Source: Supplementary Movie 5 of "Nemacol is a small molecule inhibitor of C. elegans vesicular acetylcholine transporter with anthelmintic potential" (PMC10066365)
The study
The authors put the nematode Caenorhabditis elegans on agar containing small molecules from a nitrophenyl-piperazine family, picked out in an earlier screen for compounds that affect motor activity. They score how the animals move and ask what the compounds act on.

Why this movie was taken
It is one of a set of example movies of worm behaviour on the compound, with a solvent-only (1% DMSO) control filmed separately. It shows one wild-type animal after 45 minutes on solid medium containing 60 µM Nemacol-1 and 1% DMSO, with a lawn of OP50 E. coli as food. The worms in these assays are young adult hermaphrodites. Single panel, greyscale transmitted light, no fluorescent marker. The description mentions no touch with a wire for this movie. Scale bar 100 µm, lower right. No clock is printed; the frame interval, total duration and microscope used for the movie are not stated, and many frames in the file are repeats.

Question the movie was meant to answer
How does a wild-type worm move and hold its body while exposed to this compound, and does this change during filming?

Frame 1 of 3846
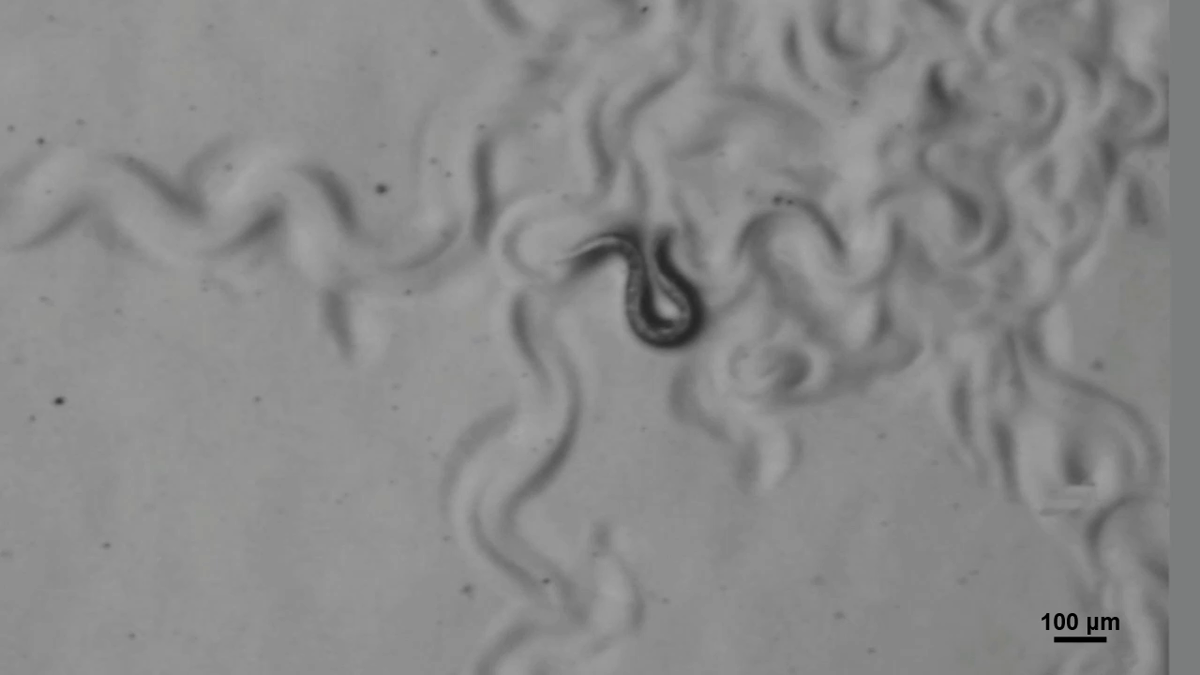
The nematode crawls by passing dorsoventral bends along its body. Excitatory cholinergic motor neurons contract the body-wall muscle on one side, and they also drive GABAergic neurons that relax the opposite side. Command interneurons choose forward or backward movement, and stretch feedback helps pass each bend to the next segment. On agar, a wild-type worm normally holds a shallow S and leaves a sinusoidal groove. The experiment asks whether 45 minutes on Nemacol-1 disturbs this coordination.

Here the animal holds a deep bend: its midbody folds into a hairpin, with the two limbs almost touching at the neck of the loop, and a shallower opposite bend leads to one thin-looking end. Both ends lie partly hidden in groove and fluid edges, so outline alone cannot say which is the head. Muscle on the inside of the hairpin is probably strongly shortened while the opposite side is stretched. A drug-induced imbalance could produce this: in other work, worms with a defective or blocked vesicular acetylcholine transporter coil [PMC8664489, PMC3341389]. But an untreated worm also folds like this during an omega turn, so one frame cannot separate the two. Regular wavy grooves on one side and a tangle of tight curls on the other record earlier crawling and turning, though whether this worm made them, or made them while on the drug, is unknown. What matters next is whether the bend travels and opens or stays fixed.

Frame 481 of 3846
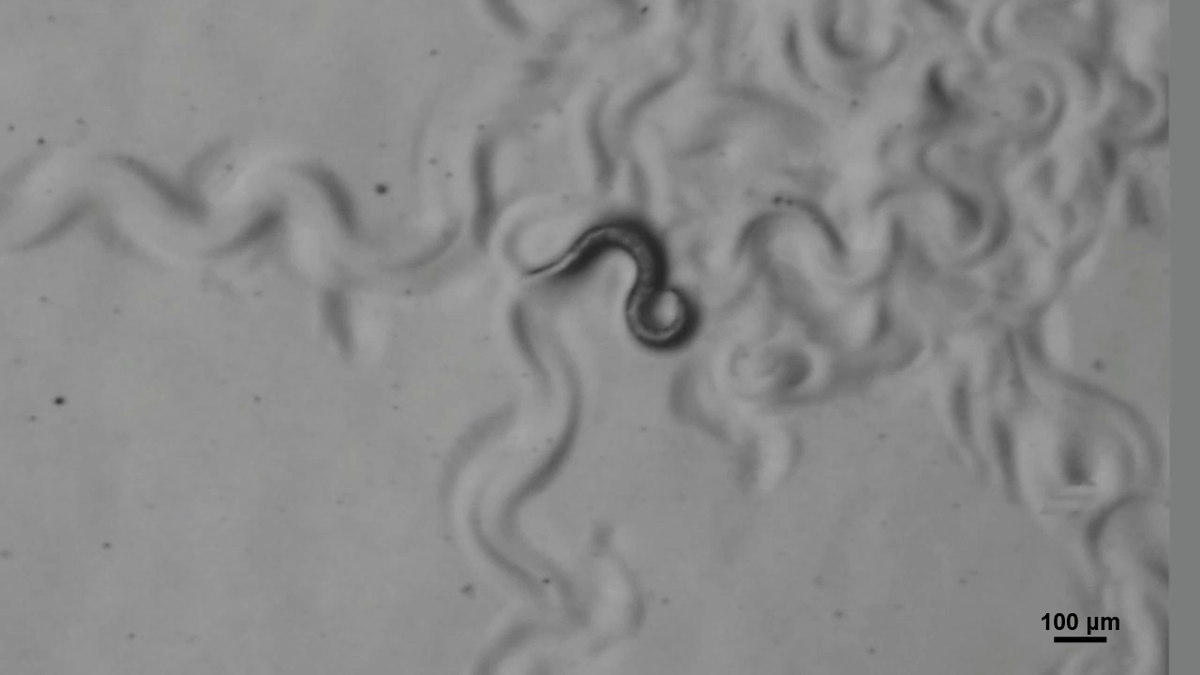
The worm slides forward along its own curved path, so its motor circuit can still pass a bend along the body. After small sways of the limb behind the hairpin, the thin end at the front pushes farther out while that trailing limb slides into the loop. The hairpin stays at nearly the same place on the agar, so the body is feeding through it and the strongly bent region shifts from midbody toward the trailing end. That weakens the idea of one muscle segment locked in contraction. The leading end is probably the head, although it still looks thin in its groove. In other work, forward crawling uses AVB command interneurons and B-type cholinergic motor neurons, while AVA and the A-type neurons drive reversal [PMC5780044]; the forward set is probably active here.

The displacement is short, about a tenth of a millimetre, and almost stops by the end, leaving the rear half tightly curled against the body. Deep bending with stalled progress would fit disturbed cholinergic signalling, but a worm leaving an omega turn could look similar. Whether the leading end now carries the worm away should help distinguish them.

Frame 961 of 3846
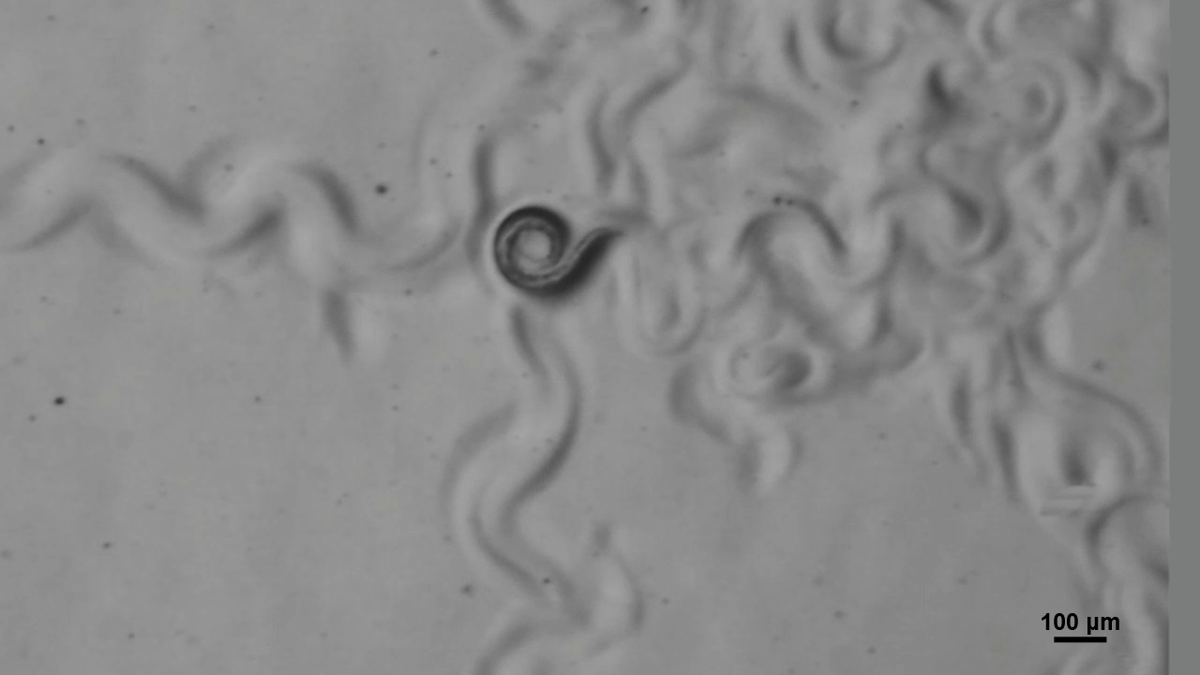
After a pause, the worm comes out of one coil and winds into another. The body slides along its own path past the same midbody bend, the old curl empties into a groove, and the leading end hooks round into a new ring. So the muscle in the first coil was not locked, and bends still pass along the body.

The trailing end leaves the old curl as a fine point while the leading end, now clear of its groove, looks blunter. This supports head-first, forward crawling.

The head motor neurons are probably holding a bend to one side without starting the opposite bend, so thrust carries the body round a ring instead of away. Both coils close toward the same side of the body. A repeated coil fits impaired cholinergic balance better than a single omega turn, in which the head normally sweeps past the body and leaves, but the worm could still exit.

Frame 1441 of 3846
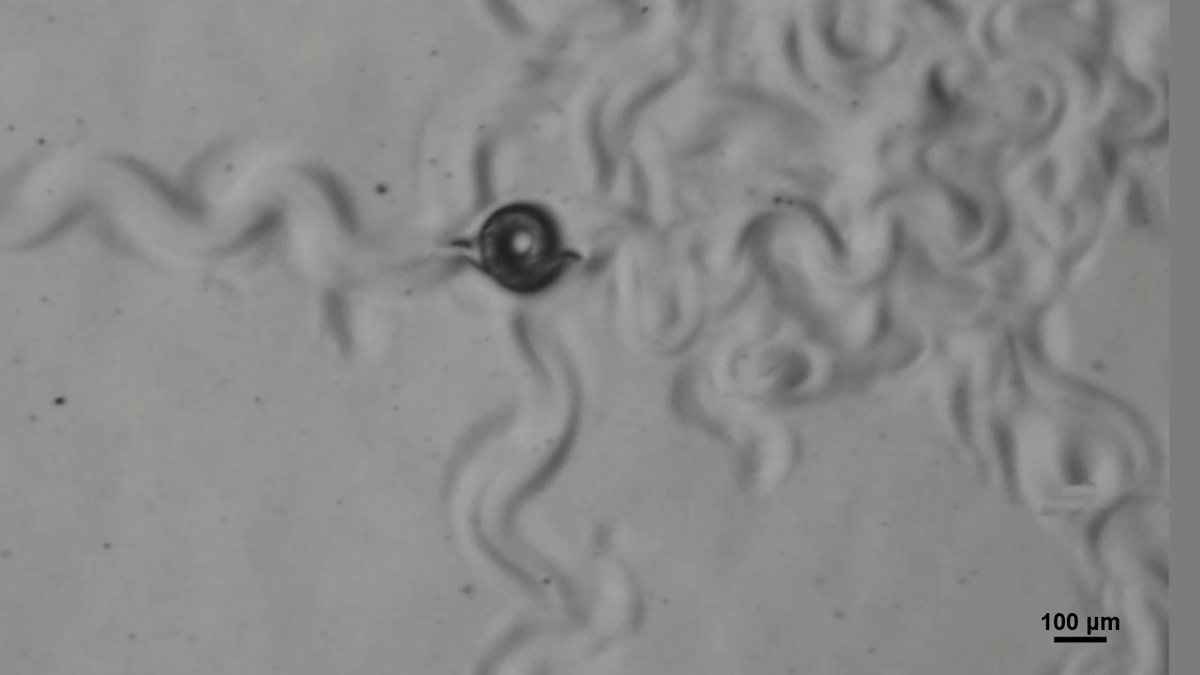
The worm winds almost its whole body into one compact ring, and its head pushes out past the outer limb without carrying the body away. At first the inner end, the probable head, only creeps deeper into the spiral. Then the ring flattens, and the head slides across the outer limb and emerges as a small tip some tens of micrometres long. This tip hooks back round the ring, still bending to the same side, and only toward the end does it begin to point away. Meanwhile the outer limb is drawn in and the body rewinds into a tight, dark disc under 200 µm across, with body segments overlapping. Fine points project on both sides of the disc; the one where the head emerged is probably the head with its fluid edge, and the opposite one could be the tail or only the edge of the fluid film.

The flattening, emergence and rewinding show that body-wall muscle still contracts and relaxes, so this is not paralysis. No opposite bend strong enough to unroll the body has formed yet. An ordinary omega turn is now less likely. Muscle on the inner side probably outweighs its partner along most segments, as in other work on worms with weak acetylcholine release, but this movie cannot identify the target.

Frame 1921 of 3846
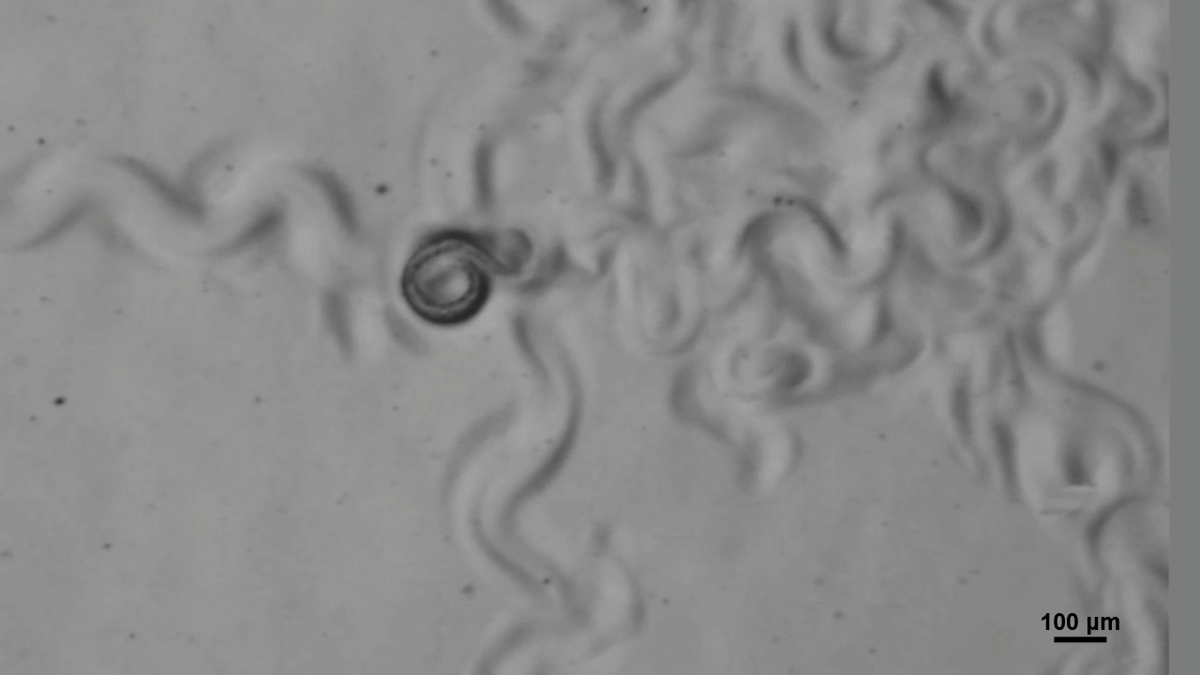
The worm breaks out of the compact disc and coils again, this time toward the opposite side of its body. After a slow start the leading end extends away from the ring, and the body briefly forms an S as the rest feeds through the old curl. The leading end then keeps bending until it closes a new ring beside the old one, leaving a faint imprint and probably the last of the tail in the old spot. The leading tip is rounded and the trailing end draws out into a fine hook, so this is probably forward crawling, head first.

An opposite bend has now formed, so muscle on one side does not permanently dominate. Both dorsal and ventral muscle can contract strongly and pass bends backward. What seems to fail is ending each head bend in time, so a bend that should reverse winds into a ring. Altered cholinergic drive or its feedback could do this, but the movie cannot say which. Net travel is only about 150 µm.

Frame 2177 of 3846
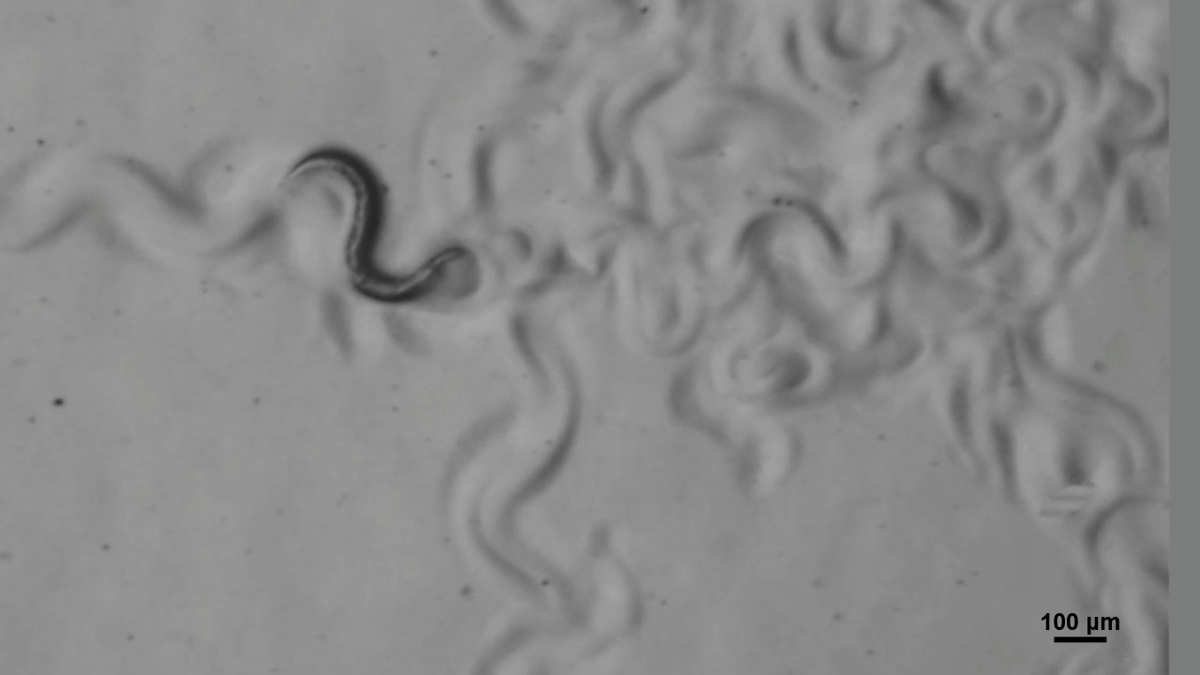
The worm unwinds from the coil and, for the first time in these notes, makes several alternating bends in a row. Its head crosses the ring and pushes out as a fine tip, slowly at first, then faster. It swings one way and then the other, while the rest of the body follows it round the loop and leaves an empty imprint. The leading end finishes roughly 300 µm from the ring, and the body holds an S before almost stalling.

So the circuit can still switch bends and pass them along the body, and ending a bend is an intermittent problem rather than a constant one. Opposing dorsal and ventral muscle must take turns to make this S. Probably cholinergic drive is unstable rather than absent, though drug effect and spontaneous pauses cannot be separated here.

The end that leads out is the inner end of the coil, the same end that led the worm in, so this is still head-first crawling. Its pointed look is probably the tip lying in a groove edge. The next bend will show whether alternation lasts.

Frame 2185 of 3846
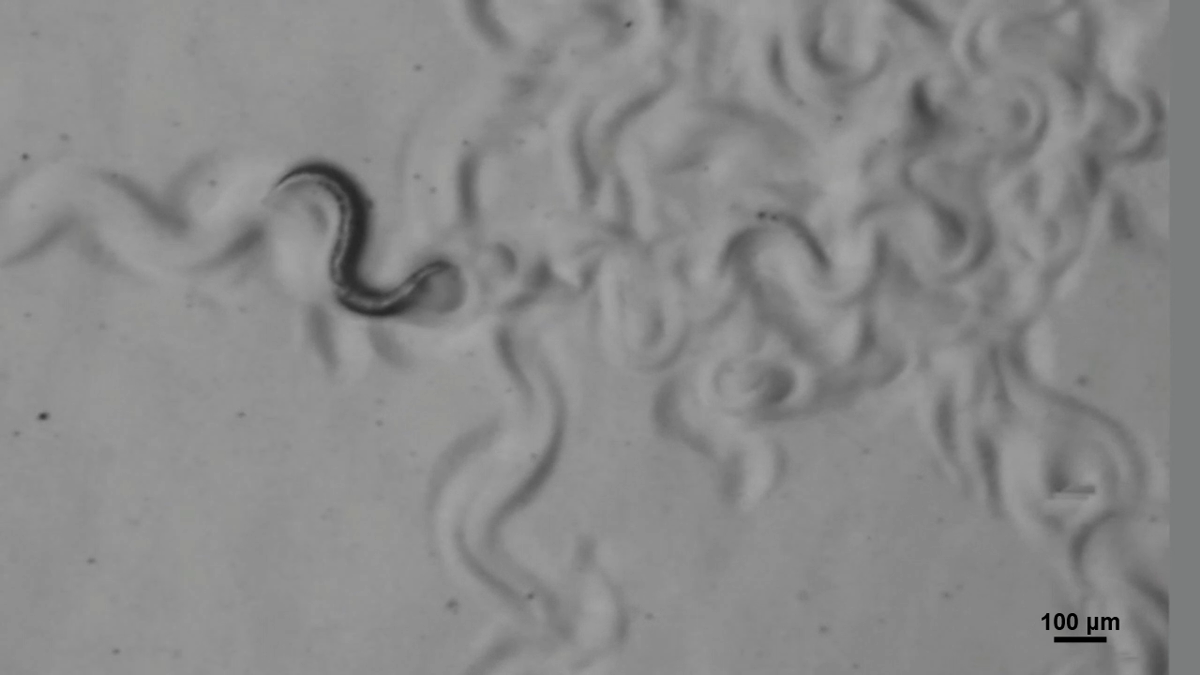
The worm pauses, holding the S it had just formed without passing either bend along its body. Its whole outline keeps its place against its own grooves and the empty coil imprint. The apparent displacement is the field of view shifting, since the surrounding tracks move with the animal, so it should not be read as crawling.

Opposite bends sit side by side and neither deepens into a ring, so dorsal and ventral muscle are probably holding balanced tone in different segments, or the body is simply resting in its groove with little active contraction. A brief halt like this also occurs in untreated worms, and only a few frames have passed, some probably repeats. It therefore neither supports nor weakens the idea of unstable cholinergic drive, and the unmoving ends cannot settle which is the head.

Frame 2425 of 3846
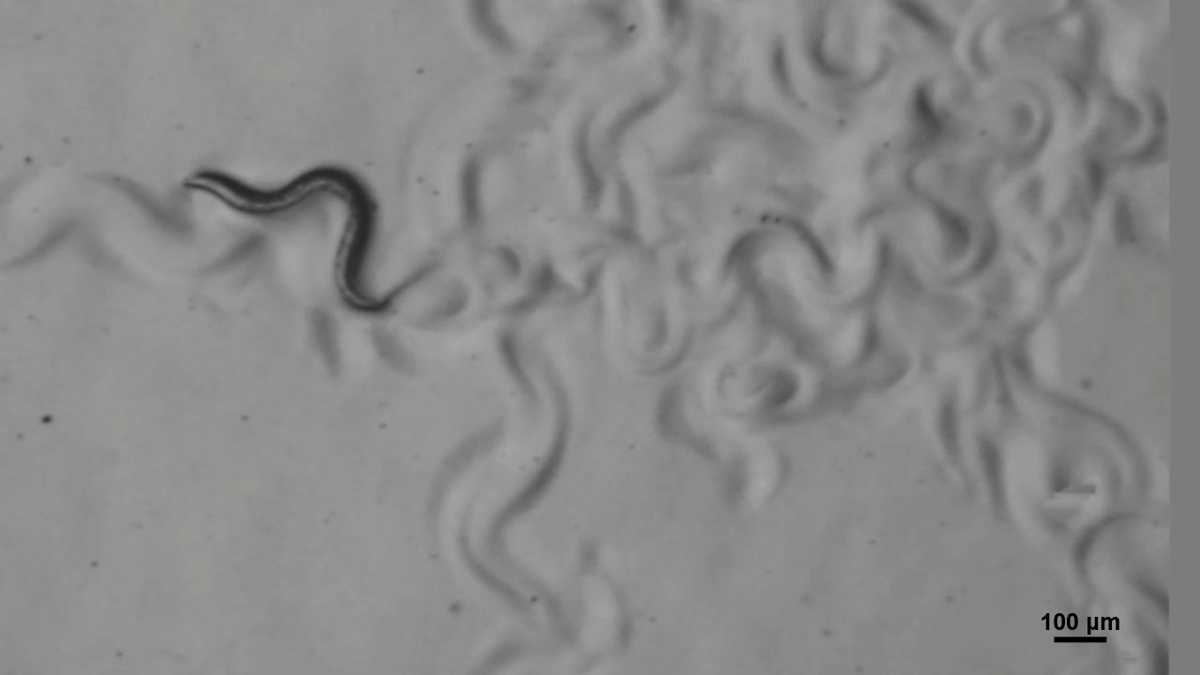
The worm crawls out of its pause and adds a new alternating bend, so it is now making a fairly ordinary wave. The front first straightens, then dips and lifts again, while the two older bends stay nearly fixed on the agar and the body feeds through them. That is how a wave passing backward along the body pushes a worm forward: dorsal and ventral muscle take turns in each segment as it slides past.

The leading end now looks rounded, which fits head-first crawling. The fine line behind the trailing end stays in place on the agar as the body slides away from it, so it is probably the edge of the groove rather than a tail whip.

This time the head bends are shallow and reverse before closing into a ring, which supports an intermittent fault in motor control. Progress is modest, about 170 µm, and continues in small uneven steps to the end. Whether this is partial recovery or a lull between coils is unclear.

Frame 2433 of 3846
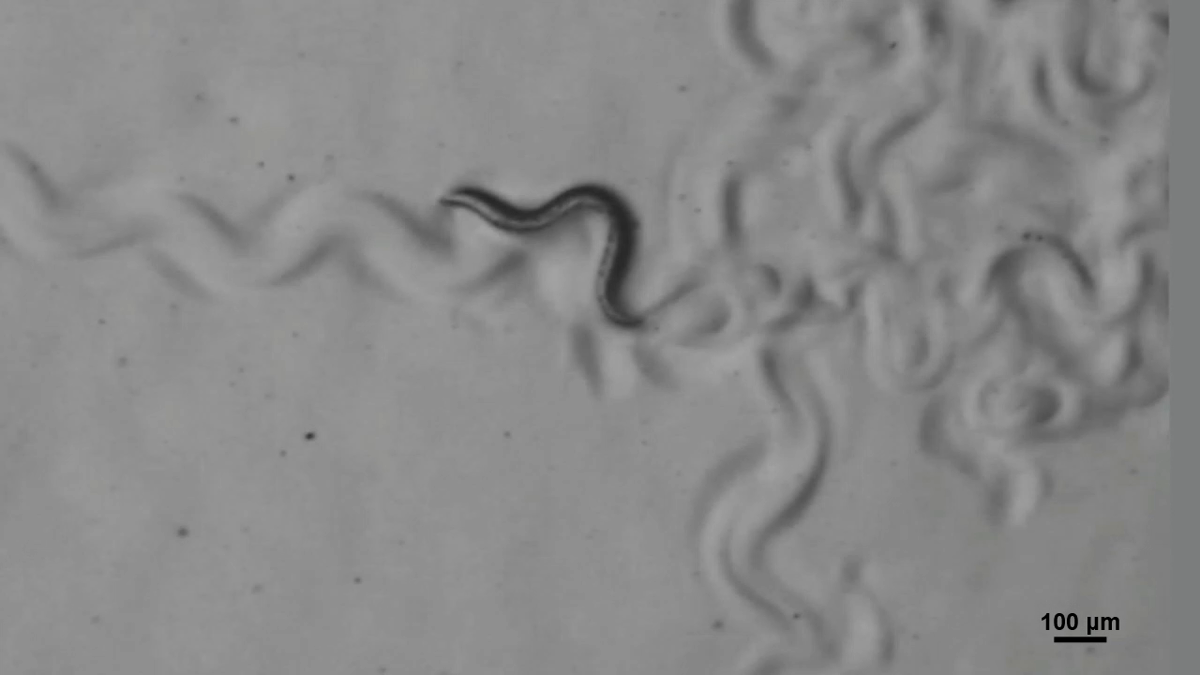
The worm keeps creeping forward at about its earlier pace, holding its alternating bends while the body slides slowly through them. Measured against the nearby grooves and specks, the head gains only about 10 µm and the strong rear bend stays in place on the agar; the large apparent jump comes from the field of view shifting. Over so few frames this is ordinary slow progress rather than a halt, with no new head bend and no coil beginning. Opposing dorsal and ventral muscle are probably still alternating as segments pass the fixed bends.

The shift reveals more of a regular wavy track ahead of the head, made before this moment. Its bends are spaced more widely than those in the worm's front half, so it probably records freer crawling. Because its maker and age are unknown, it cannot serve as this animal's pre-drug baseline. So small a step cannot distinguish recovery from a lull between coils.

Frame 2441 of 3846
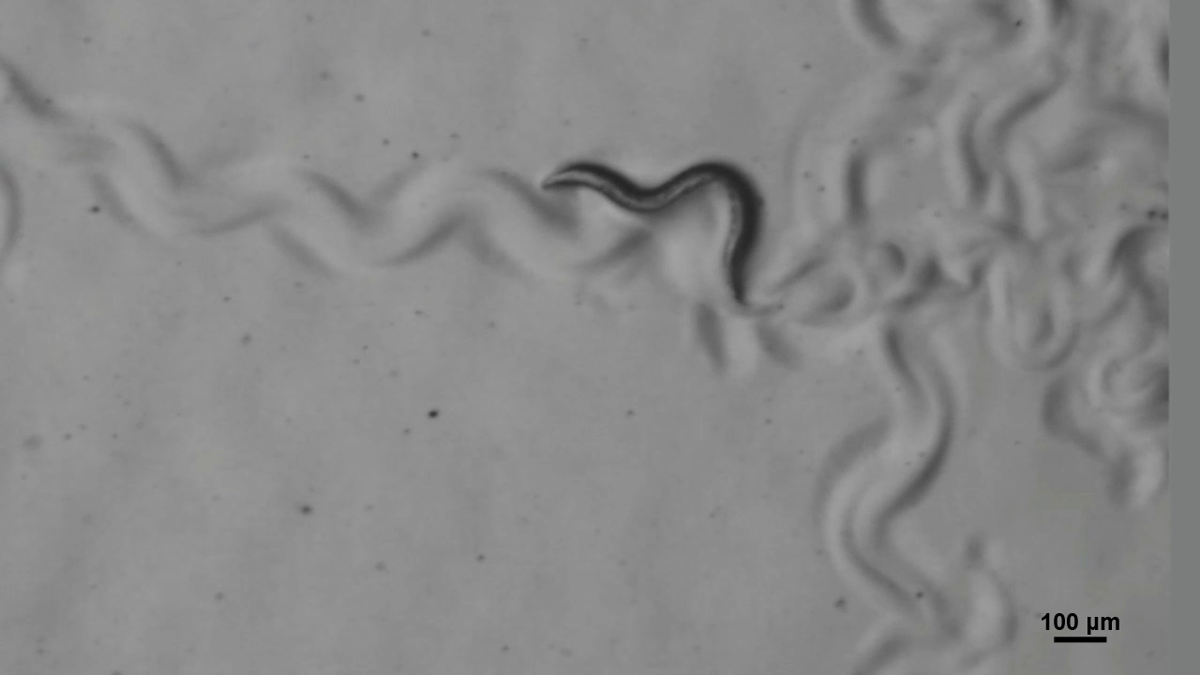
The worm advances more briskly, so the circuit that passes bends along its body is clearly active. Once the field shift is subtracted using nearby grooves and specks, the leading tip gains roughly 40 µm, several times the step just before, while the crest and trough behind it stay almost fixed on the agar. The body therefore feeds through its own standing bends, which requires each segment to change curvature as it slides past, with dorsal and ventral muscle probably taking turns. Uneven repeats in the file could exaggerate the change of speed.

At the rear, the narrowing body draws clear of the bend it had been filling. The fine line behind stays where it was on the agar, detached from the animal, so it is groove edge and not the tail.

The head follows a shallow curve toward the older wavy track without tightening into a ring. Excitatory drive is probably sufficient for slow crawling at present, but one small advance cannot show recovery from the compound.

